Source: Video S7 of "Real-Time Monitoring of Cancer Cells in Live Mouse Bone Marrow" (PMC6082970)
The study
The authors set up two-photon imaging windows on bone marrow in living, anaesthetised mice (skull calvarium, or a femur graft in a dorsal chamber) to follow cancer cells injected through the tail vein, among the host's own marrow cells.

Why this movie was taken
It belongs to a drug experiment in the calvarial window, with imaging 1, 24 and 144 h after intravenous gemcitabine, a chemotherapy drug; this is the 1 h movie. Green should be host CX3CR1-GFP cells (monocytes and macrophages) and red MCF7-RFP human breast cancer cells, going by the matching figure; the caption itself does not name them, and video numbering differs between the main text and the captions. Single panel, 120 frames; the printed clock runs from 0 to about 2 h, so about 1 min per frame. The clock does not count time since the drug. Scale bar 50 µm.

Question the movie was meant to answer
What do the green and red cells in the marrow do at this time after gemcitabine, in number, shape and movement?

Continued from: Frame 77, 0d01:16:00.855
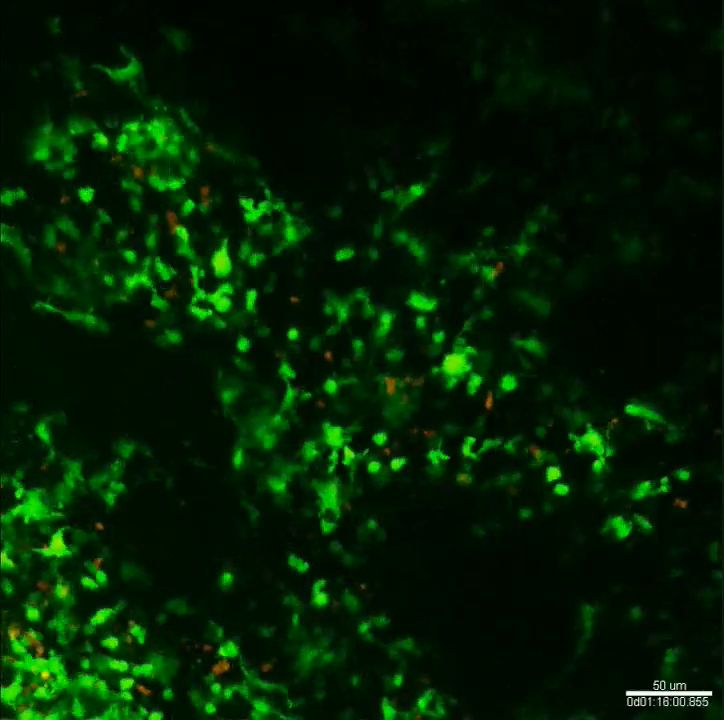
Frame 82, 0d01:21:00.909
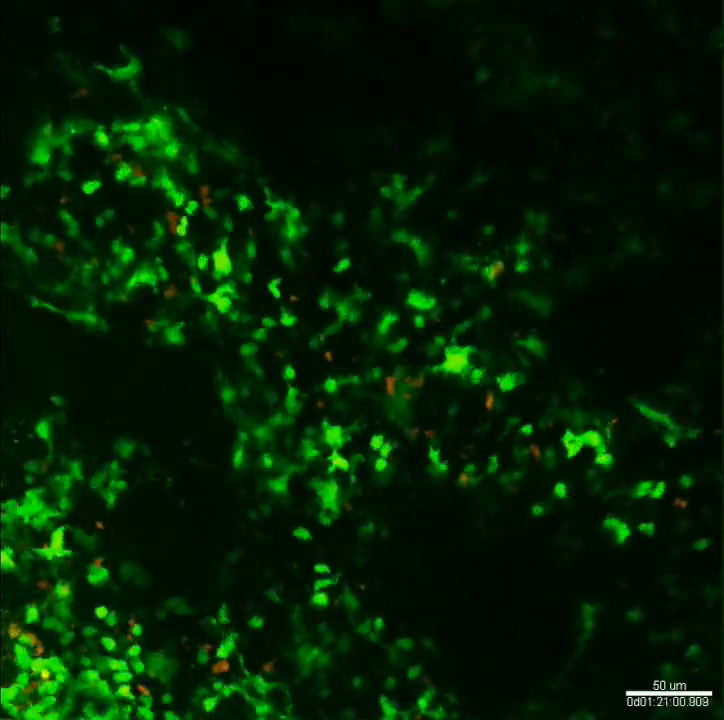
Small GFP cells, probably monocytes, leave one neighbour and join another within minutes, so migration continues unimpaired. Below the central region, one lies across a dark gap at the lower end of an anchored cluster at 76 min. It separates by about 77 min and is some 20 µm from where it lay by 81 min. The cluster's own fine processes still loop round a gap afterwards, so that ring was not an engulfment cup. Just below, the cell that had earlier crawled away turns back about 12 µm toward its rounded neighbour, from which a second, curved GFP outline is peeling away.

Farther right, the upper cell of a rounded pair crawls about 20 µm, reaching the jagged macrophage by 81 min and becoming one limb of an arch. Its partner stays put, so this is true migration, not drift; uptake is not shown.

The central macrophage spreads from a rounded form into a broad star, while the RFP body beside it remains whole. In the upper left pocket, the curled cluster collapses into a jagged mass, leaving no visible vacuole.

The solitary cell in the dark area vanishes by about 77 min, probably leaving focus, though death cannot be excluded. Neither population shows clear net loss.

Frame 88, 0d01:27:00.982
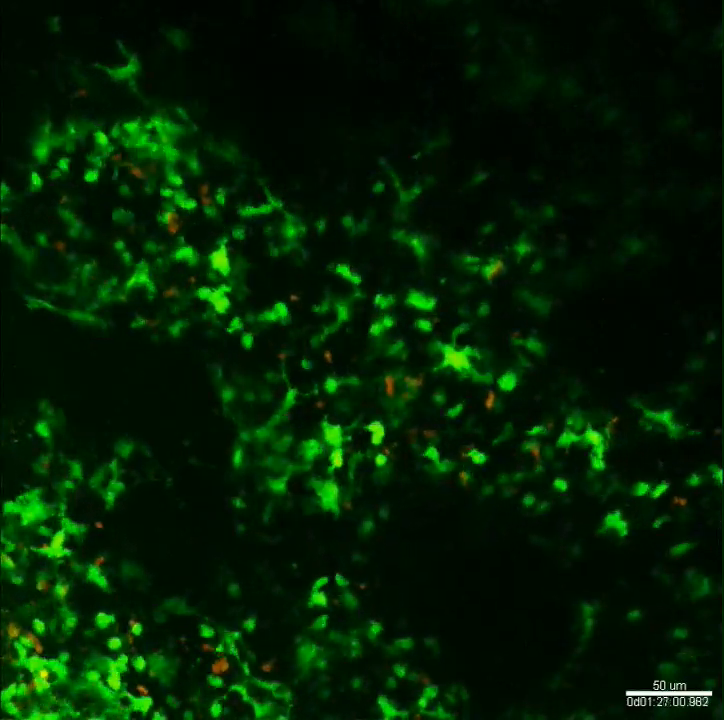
The small GFP cells, probably monocytes, keep switching between rounded and polarised, crawling shapes. Right of the upper left pocket, one goes from about 8-10 µm and rounded to nearly 18 µm long by 87 min, while small neighbours below gather into a lobed row. Its centre advances about 10 µm over the same four minutes, so it is already crawling at 2-3 µm/min as it polarises.

In the pocket, a GFP cell slides 8-10 µm off a large RFP body, leaving it whole and in place.

At the pocket's upper right edge, a bar about 25 µm long joins a branched macrophage-like cell by 87 min; it could be a stretched small cell or that cell's arm. Farther down, a thin process, exposed after a rounded cell shifts away, reaches toward an RFP speck, consistent with sampling.

The central macrophage narrows from a broad star to slender arms, and the far-right arch breaks into branches. The cell that detached below the centre is no longer seen, perhaps out of focus. Neither population shows clear net loss.

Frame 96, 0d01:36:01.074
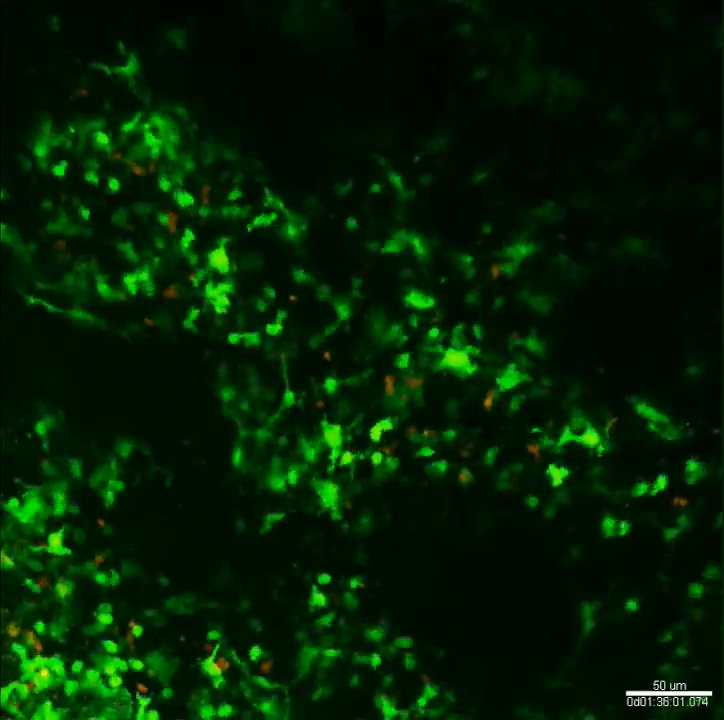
One small GFP cell, probably a monocyte, carries its earlier polarisation into sustained travel. The cell that had elongated right of the upper left pocket crawls on in a stretched form to about 90 min, rounds up near 92-93 min as it turns, then stretches again and merges in outline with a stationary, elongated GFP cell by 95 min. It covers about 30 µm in 8 min. That speed, about 4 µm/min, fits amoeboid migration.

Above and right of the central macrophage, a GFP cell overlaps an RFP body until about 93-94 min, then shifts off it. The RFP stays in place, so this too was contact without removal.

The central macrophage loses its thin spike by about 92 min and later shows broad upright projections, though small cells beside it may add to them. Next to it, a rounded GFP cell spreads from about 11 to 20 µm, becoming jagged beside another unmoved RFP body. This reads as renewed adhesion and probing rather than fragmentation.

Below left, an apparent limb of a bright cluster rounds up and separates, so it was probably a neighbouring cell. Neither population shows clear net loss.

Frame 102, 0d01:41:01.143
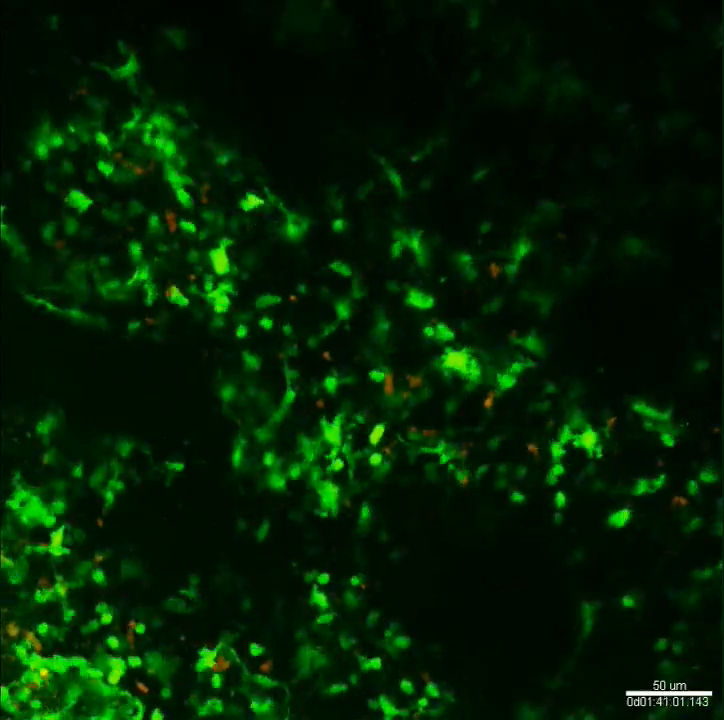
The small GFP cells, probably monocytes, keep patrolling between anchored cells, and one reaches a fresh RFP body. Beside the bright cluster in the upper left pocket, a rounded cell barely moves until about 98 min, then crawls roughly 14 µm in 3 min and overlaps a fixed RFP body. Whether it was attracted or just passing is unclear, and earlier overlaps all ended without removal.

A faster cell enters the dark area between the lower left and central marrow. An elongated GFP body about 9 µm long lies at its left edge at 100 min and is about 13 µm farther on at 101 min, several times the pace of the cells crawling in tissue. An unlabelled vessel is a likely path.

Another small cell leaves a pair on the pocket's lower margin, narrows and dims at about 99 min, then reappears elongated about 13 µm away, in the marrow below. That fits squeezing through a tight space or dipping out of focus.

The central macrophage pulls in its upright projections while two small cells stay separate above it; at the far right, a jagged mass opens into a beaded chain. Neither population shows clear net loss.

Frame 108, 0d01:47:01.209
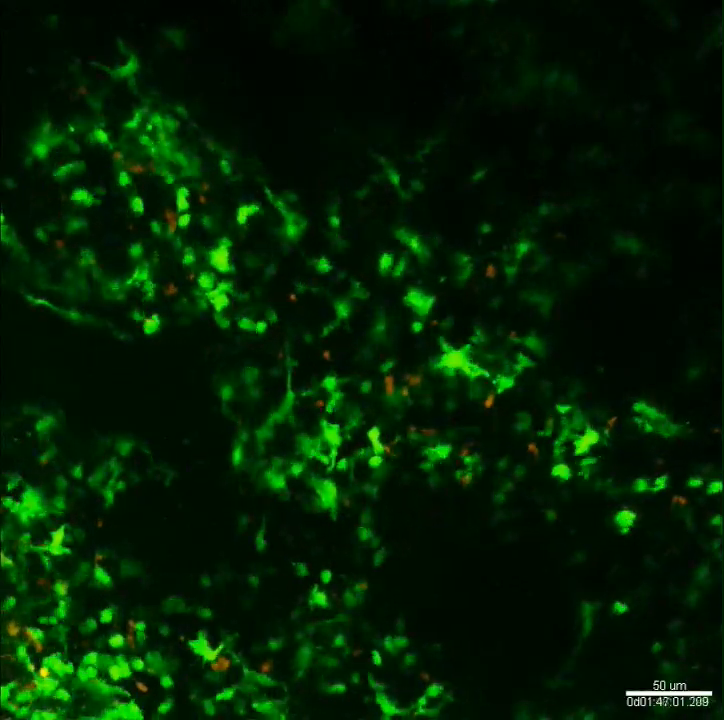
A GFP cell completes a fast, straight crossing of the dark area. It has moved about 39 µm in the 3 min to 103 min, near 13 µm/min, and is lost at the edge of the central marrow by 104 min. That is about three times the tissue crawling here and matches monocytes patrolling microvessel walls (roughly 9-17 µm/min, PMC5742122), so it was probably inside an unlabelled vessel.

Another small GFP cell, probably a monocyte, links two RFP bodies in one trip. The cell that had just reached an RFP body in the upper left pocket stretches over it, slides off by about 104 min, and crawls roughly 23 µm to the lower margin, where it partly overlaps another RFP body by 107 min. Both bodies stay where they were, so it carried nothing off; at about 4 µm/min chance encounter explains it as well as attraction. Higher in the pocket, a rounded GFP cell settles against the large RFP body from about 104 min.

Below the centre, a small cell appears between a rounded GFP cell and the cluster under it, then forms a narrow bridge by 106-107 min. Nearby, a bright cell becomes waisted as it reaches a neighbour, more likely squeezing or stretching than dividing.

The central macrophage extends a long arm into a star shape. Neither population shows clear net loss.

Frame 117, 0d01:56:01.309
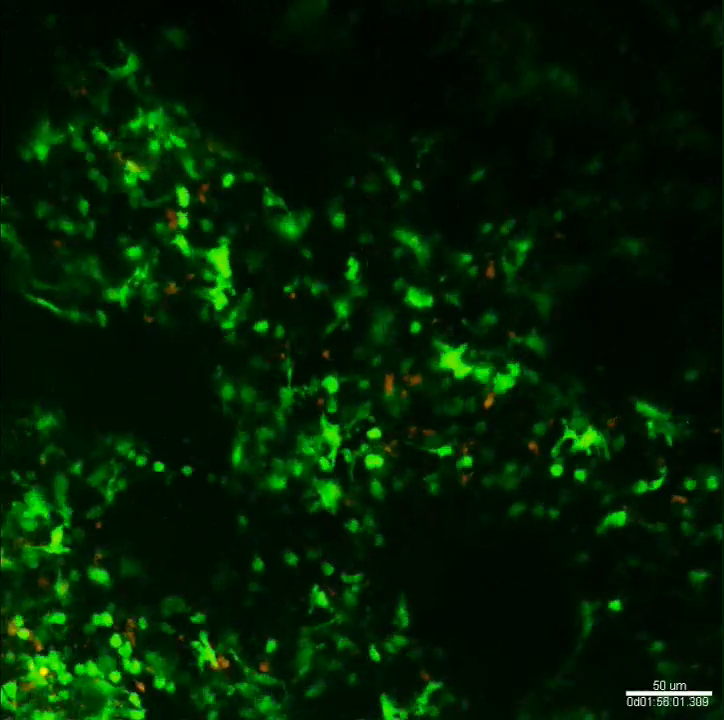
Some small GFP cells, probably monocytes, keep leaving RFP bodies, but one stays. On the lower margin of the upper left pocket, one slides off its RFP body by about 110 min, leaving it in place. Higher up, the rounded cell beside the large RFP body remains against it for the whole interval, over 10 min in all, and overlaps its edge at 116 min; this is longer than the brief contacts so far, but the body does not visibly shrink.

To the right, a bright mass resolves by 110 min into two cells, ending nearly 30 µm apart, one against a macrophage-like cell's process; separating neighbours explain this more simply than division. Below the centre, the waisted cell rounds into one body beside its rounded neighbour, which supports stretching over division. A branched cell beside the pocket loses its long lower arm by about 112 min but keeps its thin upper spike.

At 116 min, a row of round GFP spots, each about 6 µm, lines up for roughly 35 µm, with fainter ones beyond, along the path the fast cell took at 100-103 min. They were absent a minute earlier, so they may be several cells in a vessel, or one moving cell captured repeatedly during the scan. Neither population shows clear net loss.

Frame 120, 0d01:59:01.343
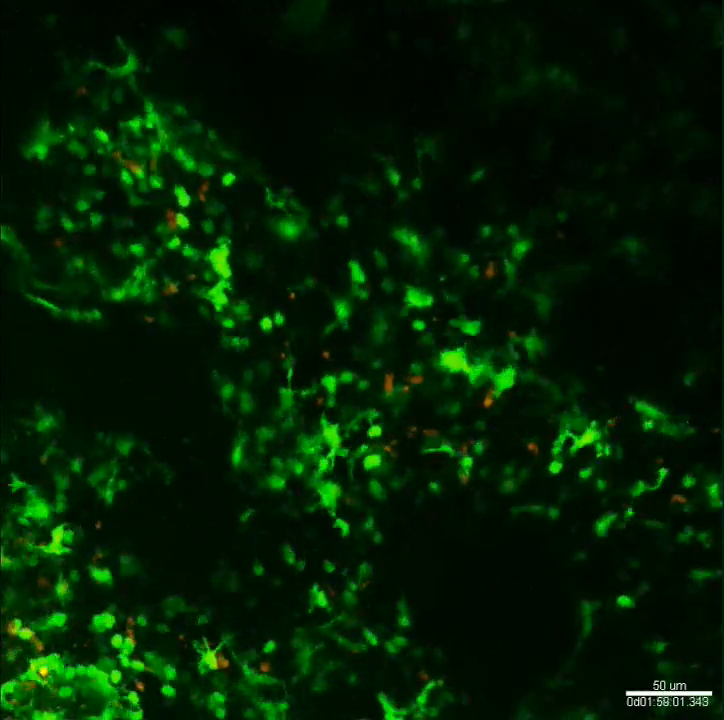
Something carried GFP cells, or one GFP cell, rapidly through the dark area: the row of spots at 116 min is gone a minute later. It ran along the same line as the slower cell at 100-103 min, so two passages at different speeds share one path. That fits an unlabelled vessel, crossed once at wall-crawling pace and once by flow, although one cell could have been captured repeatedly during the scan.

In the tissue, the central macrophage draws its star-like projections into a rounder outline by 118-119 min, while a GFP cell brightens above it, probably entering focus. Farther down, a macrophage-like cell spreads radial processes beside an RFP body, which stays whole. In the upper left pocket, the rounded GFP cell is still against the large RFP body, now for about 15 min. A small cell shifts about 6 µm toward the cluster below the central marrow and joins it by a thin strand.

Over two hours, host myeloid cells remain motile, while most RFP bodies stay in place, with no clear net loss or proven uptake. This fits an early stage before visible gemcitabine toxicity, but stationary RFP does not establish tumour-cell viability or identity, and without an untreated control, subtle drug effects remain possible.

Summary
Host CX3CR1-GFP cells divide into two behaviours. Anchored, macrophage-like cells remodel their arms, while small rounded cells, probably monocytes, crawl between them at about 3–4 µm/min where they could be followed. The central macrophage shows the first: it is jagged early, rimmed around a dark space at 23–28 min, star-shaped near 81 and 107 min, and rounder by 119 min. The second appears in files that form and dissolve beside an anchored macrophage (45–66 min), a 30 µm crawl (87–95 min), and a trip between two RFP bodies (about 98–107 min). Small cells repeatedly touch RFP bodies and usually leave within minutes; one stays against a large body from 104 min to the end. A GFP cell crosses a dark area at about 13 µm/min (100–103 min), and a row of GFP spots on the same path at 116 min suggests transit in a vessel. This fits gemcitabine's known action: it blocks DNA synthesis, which crawling does not need; in mouse tumours S-phase arrest was measured 18 h after dosing (PMC5620209). Without an untreated control, normal motility cannot be distinguished from mildly altered motility.

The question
Partly answered. GFP cells remain abundant from 0 to 119 min: automated counts of bright GFP peaks stay near 200–255 per frame without a trend, though crowding and focus changes make these approximate. They switch between rounded, stretched and branched shapes and keep crawling. RFP bodies are fewer, about 30–40 detected per frame, mostly 5–10 µm, and stationary: 16 followed bodies are all present at the end, within about 5 µm of their place once a shared drift of about 10 µm is removed. No engulfment is proven. The 24 h and 144 h movies also show GFP cells and a few small RFP-like bodies, but in different-looking fields, so numbers cannot be compared. The movie cannot show whether RFP bodies are living MCF7 cells, nor isolate a drug effect without pre-drug and untreated recordings of the same marrow.

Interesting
1. RFP bodies are small for MCF7 cells (median about 17.5 µm in spiked blood, PMC7782084), give signal in both channels, and survive repeated contacts. They may be remnants, engulfed material or autofluorescence; pigment in phagocytes can mimic uptake, as in microglia (PMC10624656). In the study's early-entry movie, captioned without drug, RFP objects are also small, so size need not reflect gemcitabine, and GFP signal stays joined to one RFP cell throughout nearly 2 h. Confidence is high for contact without removal, low for identity. Test with tumour-free mice, spectral imaging, and nuclear, membrane and death markers.

2. Small GFP cells repeatedly form files along one path (45–66 min), and GFP outlines the upper-left pocket's lower margin as a thin line by 87 and 119 min. A vessel wall, stromal track or bone edge may guide them. Confidence is moderate; crowding could mislead. Test with vessel dye, second-harmonic imaging of bone collagen, stromal reporters and 3D tracking.

3. Two passages share one line across a dark area. The first, 39 µm in 3 min, matches monocytes patrolling microvessel walls (about 9–17 µm/min, PMC5742122); the second, spots seen only at 116 min, may be several flowing cells or one caught repeatedly during scanning. Confidence in a vessel is moderate, in cell number low. Test with vessel dye and fast single-plane scanning.

